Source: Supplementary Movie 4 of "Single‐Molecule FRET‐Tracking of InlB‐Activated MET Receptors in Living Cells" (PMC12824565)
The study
The authors combine single-molecule FRET with single-particle tracking to follow the receptor tyrosine kinase MET, bound by the bacterial ligand InlB, in the plasma membrane of living human U-2 OS cells.

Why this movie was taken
It is an example trajectory for the H–T label pair: InlB labelled at its head site with Cy3B (donor) and InlB labelled at its tail site with ATTO 647N (acceptor). The basal membrane was first photobleached, then left dark for 1 min so that sparse labelled molecules returned. TIRF imaging at room temperature, exciting the donor only, 40 ms per frame. Left: overlay of the two channels, apparently donor green and acceptor red (image colours not stated); the circle apparently marks the tracked molecule. Right, against time: x and y position, relative intensity (donor green, acceptor orange) and FRET efficiency E (blue). The position traces appear coloured by trajectory segment. FRET needs the dyes within about 10 nm. Printed clock 16.00 to 19.40 s. Scale bar 1 µm.

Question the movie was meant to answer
How do the position, donor and acceptor signals and FRET efficiency of one labelled receptor complex behave over time?

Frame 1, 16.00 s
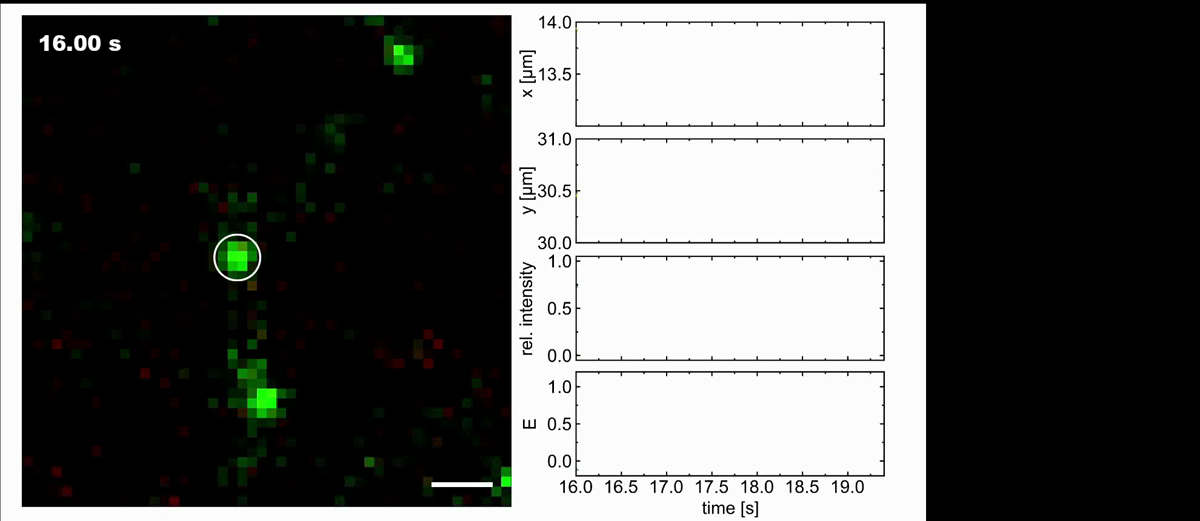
MET is a receptor tyrosine kinase whose extracellular domain normally binds HGF, and *Listeria* exploits it with its surface protein InlB to enter host cells. In earlier structural work, two InlB-bound METs pair in a 2:2 complex through InlB–InlB contacts. This brings the kinase domains together for trans-phosphorylation, signalling and, later, endocytosis.

Here InlB marks the receptor from outside: Cy3B sits on the head of some ligands and ATTO 647N on the tail of others. Because only Cy3B is excited, ATTO 647N should shine mainly when a labelled partner lies within about 10 nm, so FRET reports pairing while tracking reports how the complex moves in the membrane.

At 16.00 s a few well-separated InlB molecules occupy the basal membrane, as expected after bleaching and sparse return. The circled one, presumably MET-bound, emits almost entirely from Cy3B, with ATTO 647N signal barely above the scattered background, so it shows little or no energy transfer. That does not make it a monomer: its partner could carry bleached or unlabelled InlB, a second Cy3B, or an ATTO 647N that is dark or too far away. Its neighbours are also donor-dominated. The traces are still essentially empty, so mobility and FRET changes cannot yet be judged.

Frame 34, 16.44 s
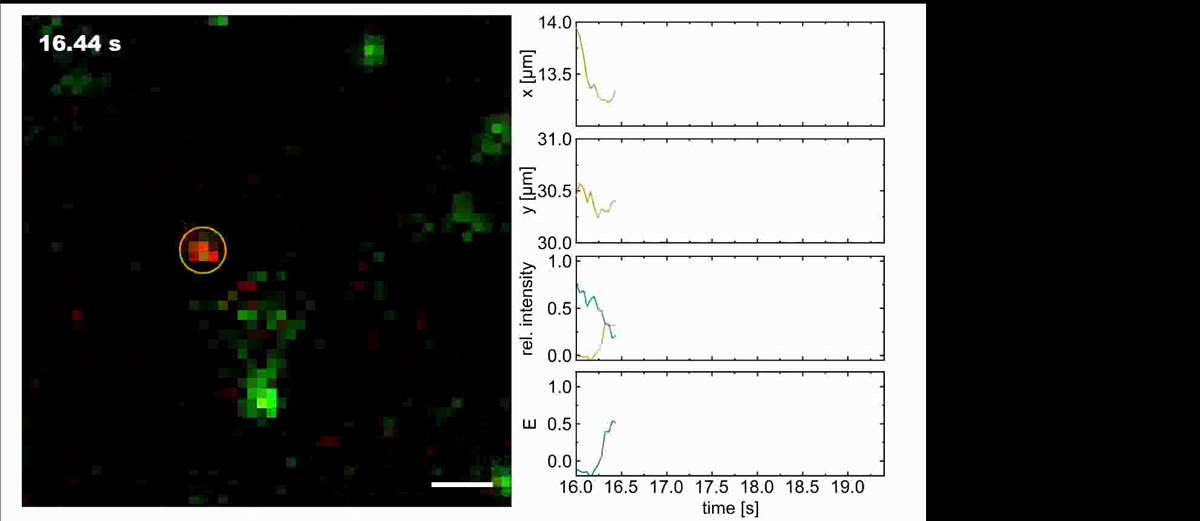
The circled InlB–MET complex switches from no detectable energy transfer to substantial FRET, which fits an acceptor-bearing partner coming within about 10 nm. Between about 16.2 and 16.4 s, Cy3B emission falls from roughly 0.6 to 0.2 while ATTO 647N rises from near zero to about 0.3, and E climbs from slightly below zero to about 0.5. This opposite change argues against simple Cy3B bleaching. ATTO 647N, not directly excited, would be invisible before pairing, so the partner's approach cannot be seen. A dark ATTO 647N recovering within an existing dimer, or a rearrangement of that dimer, could look similar.

The complex first travels about 0.7 µm in 0.3 s, then covers little ground as FRET appears. This could reflect dimerization, possibly with added drag or confinement, but so short a slow stretch could also be chance in a random walk. The bright Cy3B-labelled neighbour stays nearly fixed and donor-dominated, so the switch is specific to the tracked complex.

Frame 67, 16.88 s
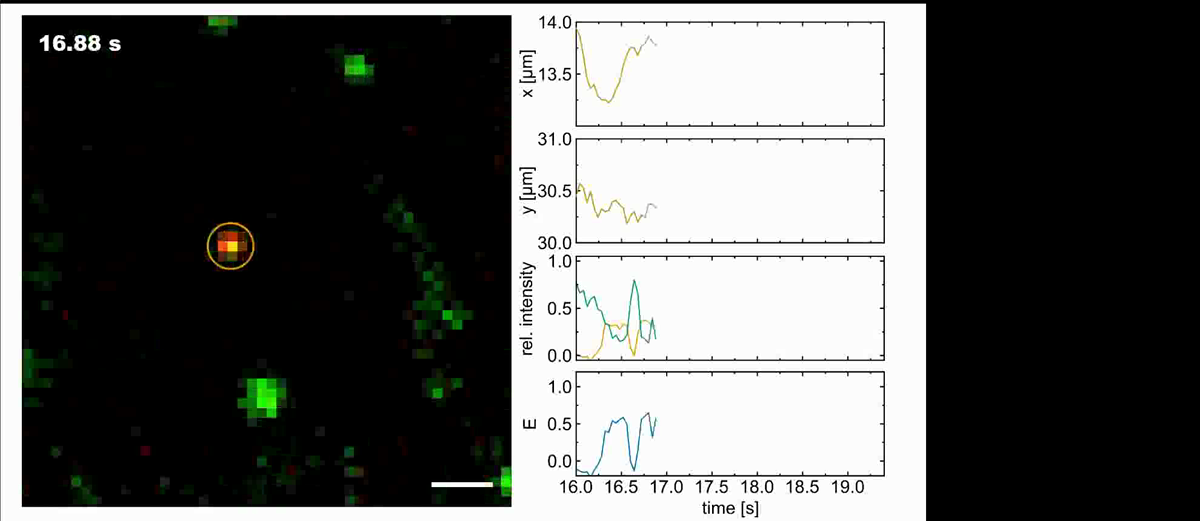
The InlB–MET complex most likely stays paired while its acceptor briefly goes dark. E holds near 0.5–0.6 until about 16.56 s, drops to slightly below zero at 16.64 s, and is back at about 0.55 by 16.72 s. Cy3B recovers to about 0.8 as ATTO 647N vanishes, then both reverse, so Cy3B remained intact but lost its energy-transfer partner for about 0.1 s. Partners that truly separated would probably diffuse apart too far to re-pair so quickly, whereas an ATTO 647N blink, or less likely a brief rearrangement of a tethered dimer, needs no reunion. The shallower dip to about 0.35 at 16.84 s may be only noise.

The dip also strengthens the earlier alternative that FRET onset was a dark acceptor recovering in an existing dimer. The slow stretch suggested earlier as a possible sign of dimerization now looks doubtful, because the complex covers about 0.5 µm between 16.4 and 16.64 s, mostly with FRET present, before slowing again.

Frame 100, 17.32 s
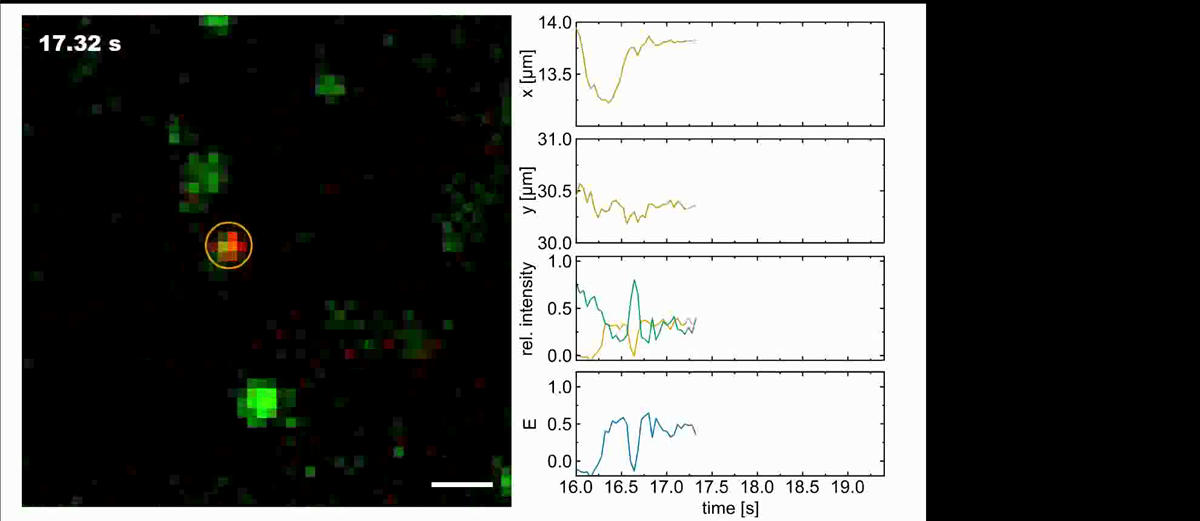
The InlB–MET complex now stays paired and almost stops moving. From about 16.8 s it remains within roughly 0.1 µm in x and y, although earlier it crossed 0.5 µm in about a quarter of a second. This is more convincing than the brief slow stretch seen before. Because it starts about half a second after FRET appeared, pairing alone probably did not cause it. The complex may have been trapped by the cortical actin mesh, or by adaptors or a forming coated pit, none of which is labelled here. In HeLa cells about a quarter of InlB-bound MET was immobile, and actin drugs made InlB-bound MET more mobile [PMC5586345].

ATTO 647N holds near 0.35, Cy3B fluctuates between about 0.2 and 0.4, and E stays around 0.35–0.55, with no further acceptor dropout. E is slightly lower than before, but the change is close to the noise, so it is weak evidence for a shift in dimer geometry.

A bright Cy3B-InlB appears about 1.2 µm away at 16.92 s, holds nearly still until 17.00 s, spreads out at 17.04 s and is gone by 17.08 s, probably ligand touching the membrane without staying bound. The fixed Cy3B neighbour remains donor-dominated.

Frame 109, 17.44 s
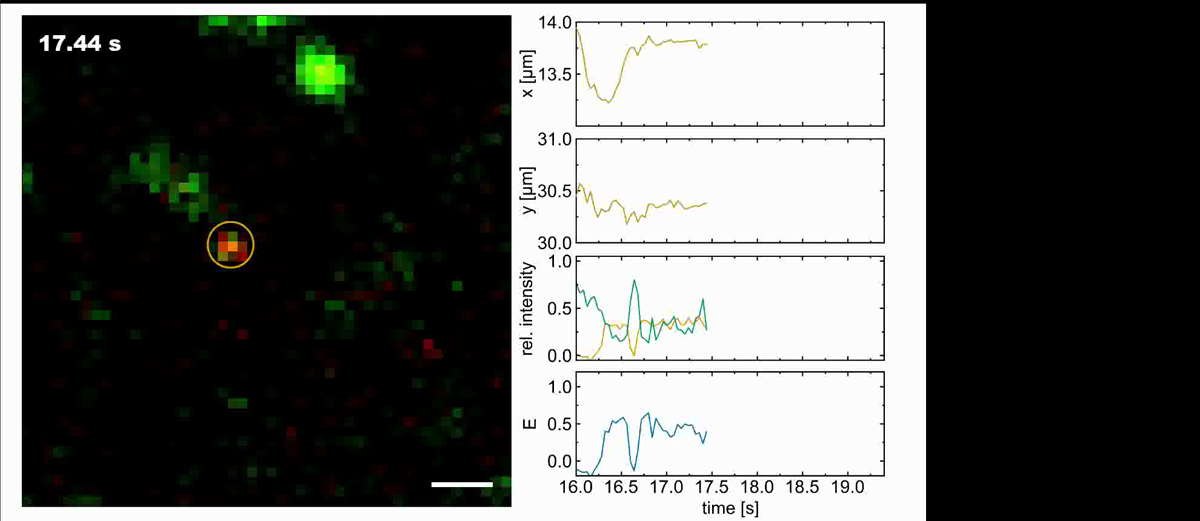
The InlB–MET complex stays paired and held in place, within about 0.1 µm, so the trapping has now lasted more than 0.6 s. At 17.40 s its Cy3B signal jumps to about 0.6 and E dips to about 0.25, but ATTO 647N stays near 0.4, and by 17.44 s E is back at about 0.4. In the earlier blink ATTO 647N vanished, whereas here it keeps receiving energy, so the pair probably did not separate. More likely, stray Cy3B light was added: a faint Cy3B signal lies beside the complex in that single frame, perhaps a ligand passing by, although noise is possible.

The long-immobile Cy3B neighbour is bright at 17.36 s, falls to about a tenth of that at 17.40 s and is indistinguishable from background at 17.44 s. This abrupt loss fits bleaching of a single Cy3B, though blinking or ligand release could look the same.

About 3 µm away, another Cy3B-InlB that has been present since the start, drifting slowly, brightens several-fold between 17.36 and 17.44 s. Because a spot was already there, this is probably a second Cy3B-InlB passing over or landing beside it, rather than a new ligand binding on its own; a brightening of its own dye is also possible.

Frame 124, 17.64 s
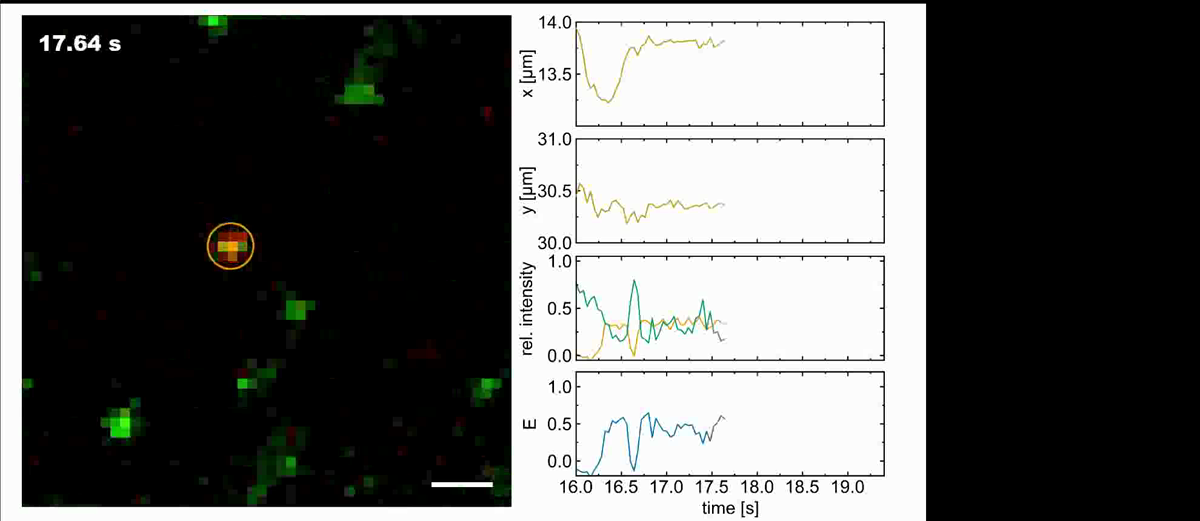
The InlB–MET complex stays paired and trapped, holding within about 0.1 µm, so the arrest has now lasted more than 0.8 s. E dips once more to about 0.25 at 17.48 s, then climbs to about 0.6 by 17.60 s. Cy3B falls from nearly 0.5 to below 0.2 over that rise, but ATTO 647N only returns to its usual 0.35. Closer dyes should raise acceptor emission as the donor falls, so this is weak evidence for a tighter dimer. Loss of stray Cy3B light is at least as likely, because diffuse Cy3B signal beside the complex fades over the same frames. E is also only back at its 16.5 s level.

The Cy3B-InlB about 3 µm away that had flared falls back by 17.52 s to the brightness it had before 17.36 s. The long-lived ligand thus stays on the membrane and only the extra light has gone, which fits a second ligand that touched down for about 0.1 s and left or bleached.

A faint Cy3B spot, about a fifth as bright as the vanished neighbour, becomes visible within about 0.5 µm of its site. It may be a separate ligand, so it does not settle whether the neighbour bleached or detached.

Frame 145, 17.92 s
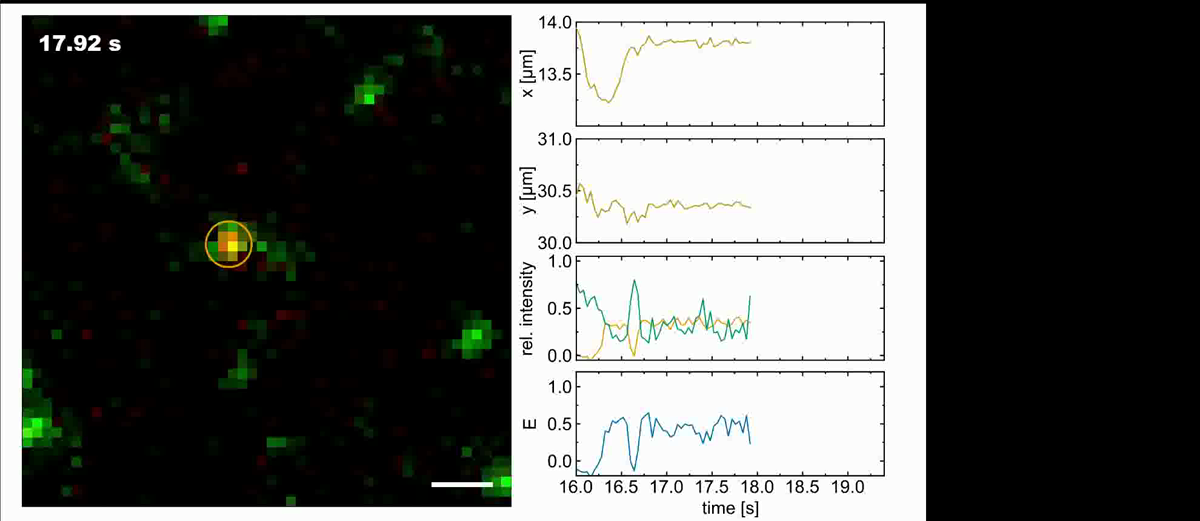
The InlB–MET complex stays paired and trapped, so the arrest has now lasted about 1.1 s, with x and y still within roughly 0.1 µm. ATTO 647N remains near 0.35, so energy transfer continues. E does not settle at 0.6 but fluctuates between about 0.35 and 0.6, so the earlier hint of a tighter dimer has not held up.

At 17.92 s Cy3B jumps from about 0.2 to 0.6 and E falls to about 0.25, but ATTO 647N does not drop. Diffuse Cy3B signal lies right beside the complex in this frame, so a passing labelled InlB probably added donor light, as suggested for 17.40 s.

Another Cy3B-InlB drifts about 0.8 µm over the interval with no clear acceptor signal, probably a membrane-bound ligand, so the arrest is not general across this membrane.

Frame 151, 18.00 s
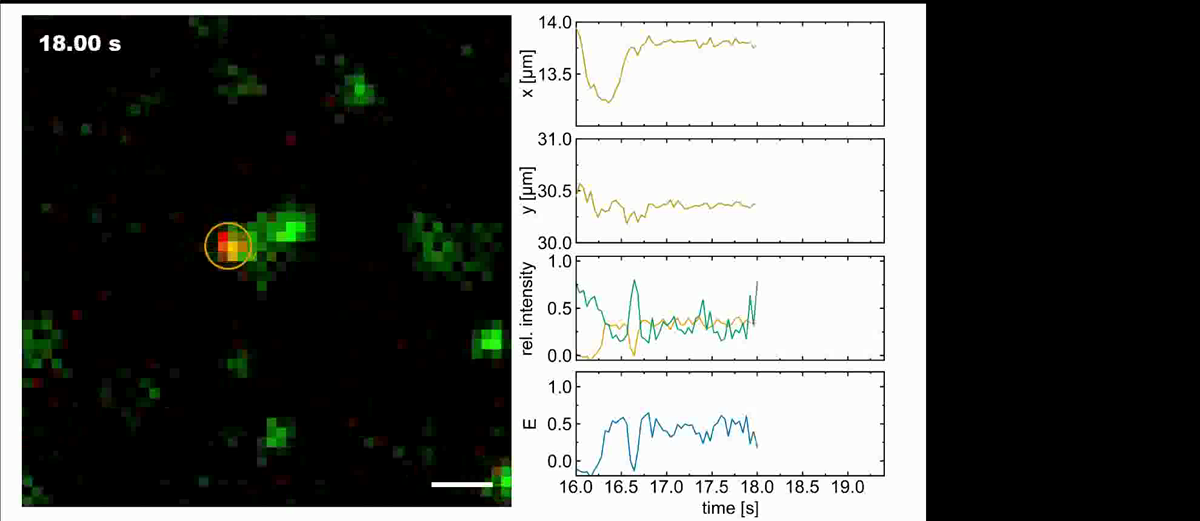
The InlB–MET complex remains paired and trapped while another Cy3B-labelled InlB moves past, so the new fall in E probably does not mean that the partners are separating. At 17.96 s Cy3B returns to about 0.3 and E to about 0.4, which shows that the 17.92 s dip was brief. At 18.00 s Cy3B jumps to nearly 0.8 and E falls to about 0.2, yet ATTO 647N stays near 0.33 and x and y barely shift. If energy transfer had been lost, ATTO 647N should have dimmed, as it did in the earlier blink.

The passing ligand, faint at 17.96 s, is a bright spot about 1 µm away at 18.00 s, with diffuse Cy3B signal reaching the complex. Spreading this far within one 40 ms exposure would be fast for a MET-bound ligand, so this is probably unbound InlB skimming the membrane, though two overlapping ligands could look similar. It strengthens the stray-donor-light explanation.

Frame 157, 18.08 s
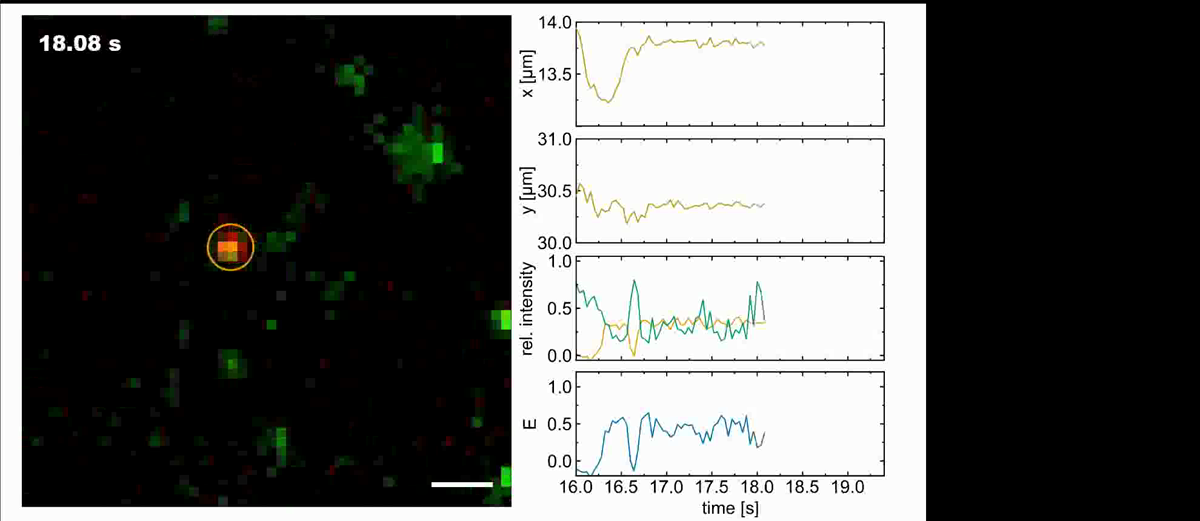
The InlB–MET complex stays paired and trapped, now for nearly 1.3 s, and the latest fall in E reverses without any sign that the partners separated. E stays near 0.2 at 18.04 s, then returns to about 0.4 at 18.08 s as Cy3B drops from about 0.7 to below 0.4. ATTO 647N holds near 0.35 throughout, and x and y stay within their usual scatter.

The bright passing Cy3B-InlB is gone by 18.04 s, leaving only faint signal beside the complex. Such rapid loss fits unbound ligand leaving the membrane, although bleaching is possible. Because Cy3B was still high in that frame, stray light explains the dip less neatly than at 18.00 s, and a fluctuation in the complex's own donor cannot be excluded.

A new diffuse Cy3B patch about 3.5 µm away at 18.08 s probably reflects another fast-moving ligand. Two compact Cy3B-InlB spots shift by a few tenths of a micrometre, so other, probably membrane-bound, ligands remain mobile.

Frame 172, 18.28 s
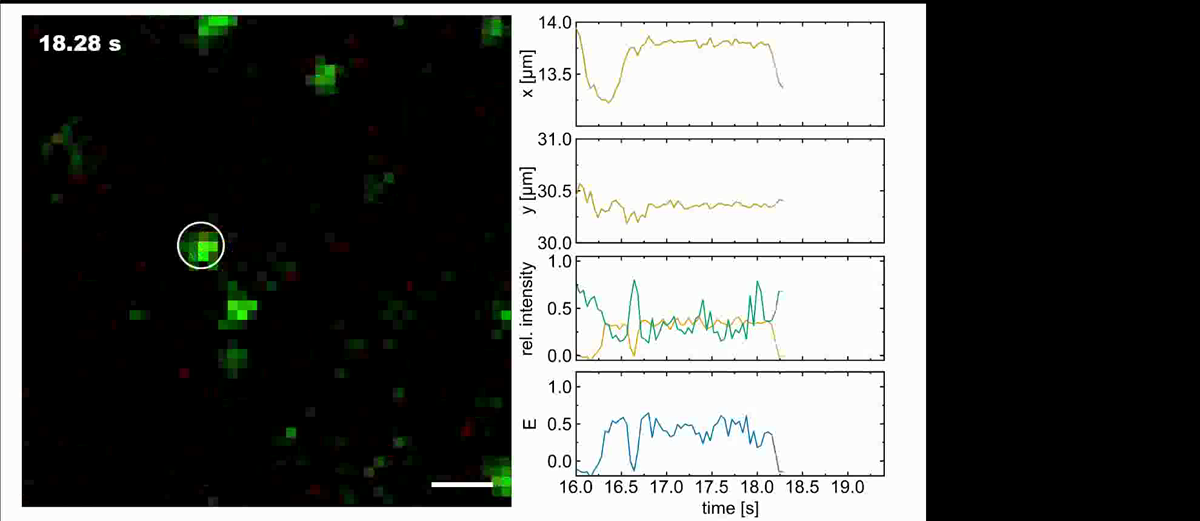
The InlB–MET complex escapes its trap after about 1.3 s and loses energy transfer almost simultaneously, with the movement starting first. At 18.16 s it has already shifted about 0.1 µm, several times its scatter in the trap, while Cy3B and ATTO 647N both remain near 0.35. ATTO 647N then falls to about zero by 18.24 s while Cy3B rises to roughly 0.7, taking E slightly below zero. This opposite change, absent from the recent stray-light dips, shows that Cy3B survived but lost its acceptor.

The complex moves about 0.4 µm along x by 18.28 s, with little change in y. Because it left the trap while still passing energy to ATTO 647N, loss of the partner probably did not cause the release, although the lead is only one or two exposures. Dimer separation on the way out could explain the FRET loss. However, ATTO 647N blinking or bleaching in an intact, newly released dimer fits equally well, and a departing ATTO 647N partner would be invisible under donor excitation. How long FRET stays absent may help, although bleaching would also be permanent.

A Cy3B-labelled InlB appears about 1 µm away at 18.24 s. It is not the lost partner, which carried ATTO 647N, so it is probably a newly arrived ligand.

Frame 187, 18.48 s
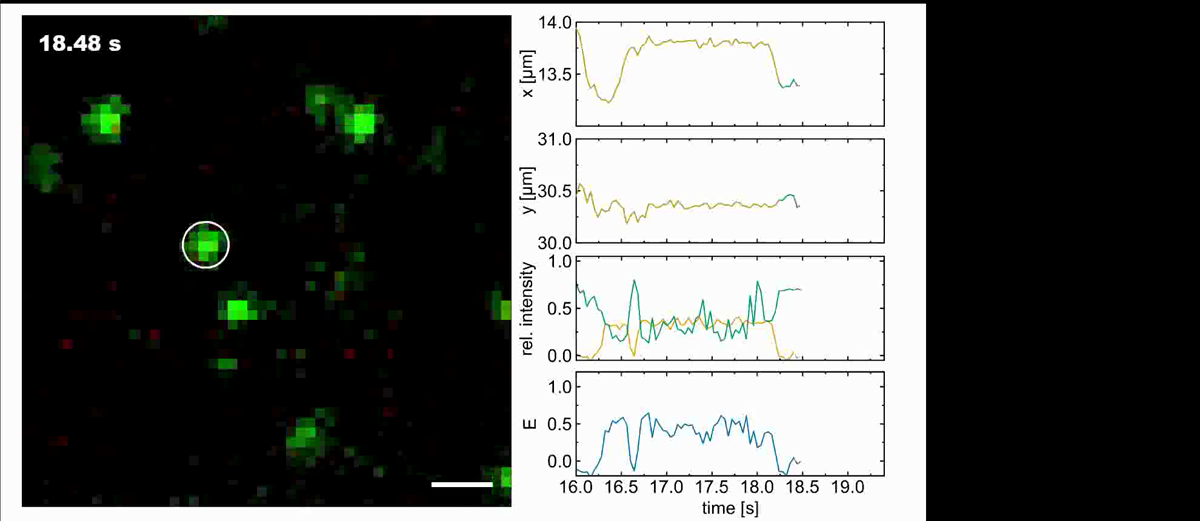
The InlB–MET complex remains without detectable energy transfer and slows again after its roughly 0.4 µm jump, so the escape looks more like a hop than a return to free diffusion. From 18.32 s its x and y stay within about 0.1 µm, close to the scatter during the previous arrest, although 0.2 s is too short to establish a new trap. The pause gives no sign that losing FRET left a freely diffusing Cy3B-labelled receptor.

ATTO 647N has now been near zero for about 0.25 s, longer than the earlier 0.1 s dropout, while Cy3B holds steady near 0.7. That makes a brief blink less likely but still cannot distinguish a departed partner from ATTO 647N bleaching or a longer dark state. The rise in E from about −0.15 to 0 is noise-level, not renewed pairing. The position trace changes segment colour near 18.25 s, close to FRET loss and the end of the jump.

The Cy3B-InlB that arrived at 18.24 s, about 1.2 µm away, stays in place, donor-dominated, while others appear briefly, probably ligands touching the membrane.

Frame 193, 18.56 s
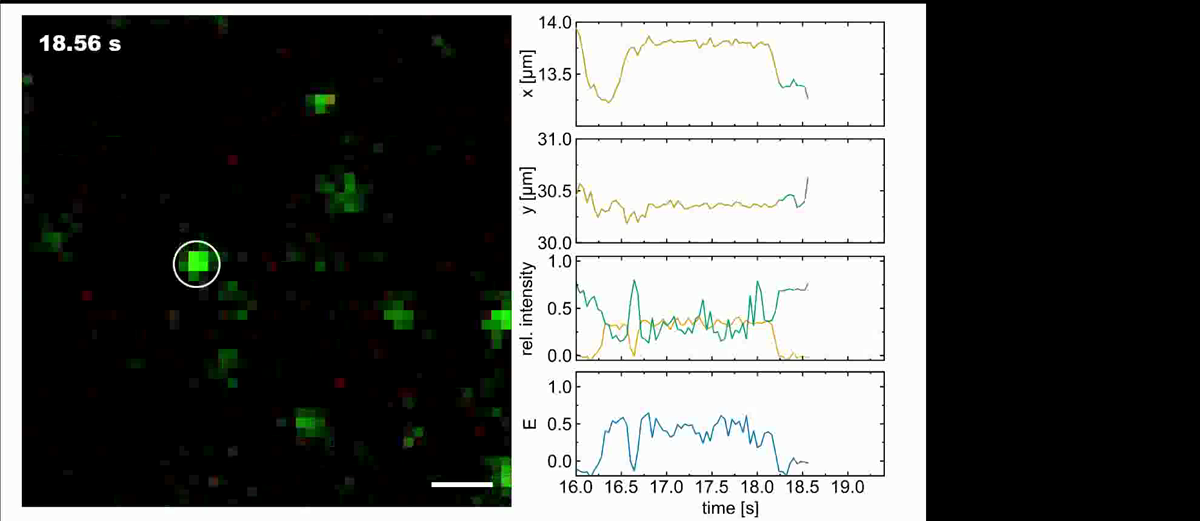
The InlB–MET complex moves again without detectable energy transfer, so the slow stretch after its escape was a pause of about 0.25 s rather than a new trap. At 18.52 s it is still close to its earlier position; by 18.56 s it has shifted about 0.25 µm, mainly along y. My reading of the escape as a single hop therefore looks too narrow: the complex has been more mobile since FRET was lost. That fits a separated, freer Cy3B-labelled receptor, but also an intact dimer released from its trap with ATTO 647N bleached, especially since the paired complex also moved quickly before 16.64 s. One step cannot establish free diffusion.

Cy3B stays near 0.7–0.75, ATTO 647N near zero and E around 0, extending the FRET loss to over 0.3 s.

The Cy3B-InlB about 1.2 µm away is nearly gone by 18.56 s, through bleaching, blinking or ligand release. The tracked step is much shorter than that gap, so a swap of molecules is unlikely.

